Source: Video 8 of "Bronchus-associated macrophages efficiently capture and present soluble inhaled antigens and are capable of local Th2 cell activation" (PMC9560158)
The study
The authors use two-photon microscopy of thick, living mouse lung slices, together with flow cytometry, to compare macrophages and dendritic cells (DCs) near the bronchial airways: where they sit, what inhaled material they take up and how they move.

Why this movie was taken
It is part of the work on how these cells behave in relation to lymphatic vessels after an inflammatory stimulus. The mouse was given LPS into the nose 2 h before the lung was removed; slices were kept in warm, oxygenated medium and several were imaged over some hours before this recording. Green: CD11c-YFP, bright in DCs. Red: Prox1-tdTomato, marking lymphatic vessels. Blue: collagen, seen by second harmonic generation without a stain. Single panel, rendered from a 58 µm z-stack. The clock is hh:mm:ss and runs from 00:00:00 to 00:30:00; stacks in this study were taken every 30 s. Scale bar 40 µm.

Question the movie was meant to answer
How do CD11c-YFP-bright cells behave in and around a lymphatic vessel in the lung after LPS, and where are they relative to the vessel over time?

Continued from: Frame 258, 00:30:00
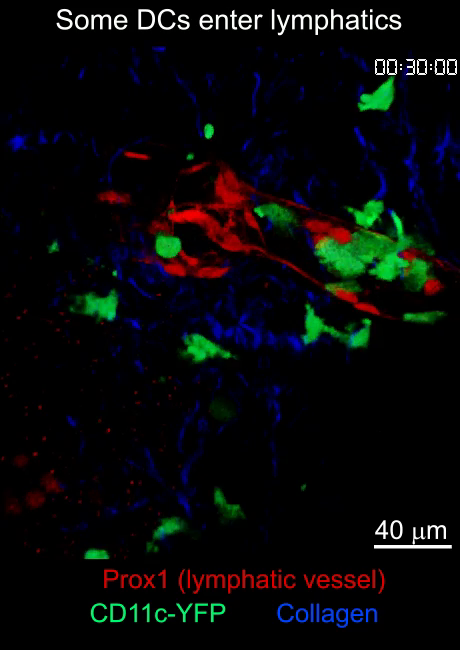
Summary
After LPS, DCs can leave the lung through lymphatics. From other work, mature DCs follow CCL21 made by lymphatic endothelium, pass through its gaps, and crawl before flow carries them. Here DCs already occupied the tissue, the outer wall and the trunk's outline at 00:00:00. One DC, draped on the wall of the broad end, stretched into the trunk by 00:06:30, withdrew by 00:08:30, tried again at 00:10:30 and lay wholly within the outline by 00:12:30. It then spread among the resident DCs (00:14:00), turned back (00:22:00), resumed and crossed between opposite walls (00:25:00–00:27:00). A second DC patrolled outside the broad end for 26 minutes, then passed the same bend and lay in the trunk by 00:30:00. Trunk DCs often moved in opposite directions, which points to actomyosin-driven crawling rather than carriage by lymph. This need not come from cutting the slice: in intact skin, DCs in lymphatic capillaries also arrest and patrol, because flow there is slow (PMC8161367, PMC6440485). Most tissue DCs kept choosing new fronts without a shared heading, while the pair beside the trunk stayed near its place.

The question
Partly answered. CD11c-YFP-bright cells probe the tissue, crawl along the lymphatic wall, and crawl, spread and reverse within the trunk's outline. One relocates from the broad end into the trunk (00:00:00, 00:06:30, 00:14:00). A second can be followed from outside, under the Prox1-positive arch and past the bend, into the trunk (00:26:00–00:30:00), and is the stronger case. Confinement between the walls, shapes that fit them and the crossing at 00:25:00–00:27:00 support a luminal position. The movie's caption says some DCs enter, and these two fit that. However, the projected stack does not resolve depth at the bend, so the wall crossing itself is inferred, and the first may have started inside. Neighbours that stay out until 00:30:00 show that proximity is insufficient.

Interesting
1. Both entrants passed the same bend of the wall. The first narrowed there twice and backed out once; the second followed about 16 minutes later, and YFP lingered at the bend in between. The bend could be a preformed flap, or the first cell could have left a trail: contact with DCs makes lymphatic endothelium release CCL21 for cells that follow (PMC8161367). Two cells are few, and a ridge is possible. Single optical sections with VE-cadherin, CCL21 and basement-membrane staining could separate these.

2. Trunk DCs reverse repeatedly and stay clustered near rounded Prox1-positive bodies. One spur reaches outside the upper wall along the same collagen fibre three times. The bodies could mark a valve, a local CCL21 or ICAM-1 foothold, or simply endothelial nuclei. The reversals are clear, the cause a guess. Integrin or CCL21 blockade and valve markers would test it.

3. The pair outside the trunk reshapes and bridges its gap, yet stays within about 10 µm of its place, while other tissue DCs travel 20–30 µm. They could be immature, lack CCR7, or be macrophages; in the study's matching recording, airway macrophages beside a lymphatic also keep their places. CD11c-YFP alone does not settle identity. CCR7, MHC II and CX3CR1 staining after imaging would help.

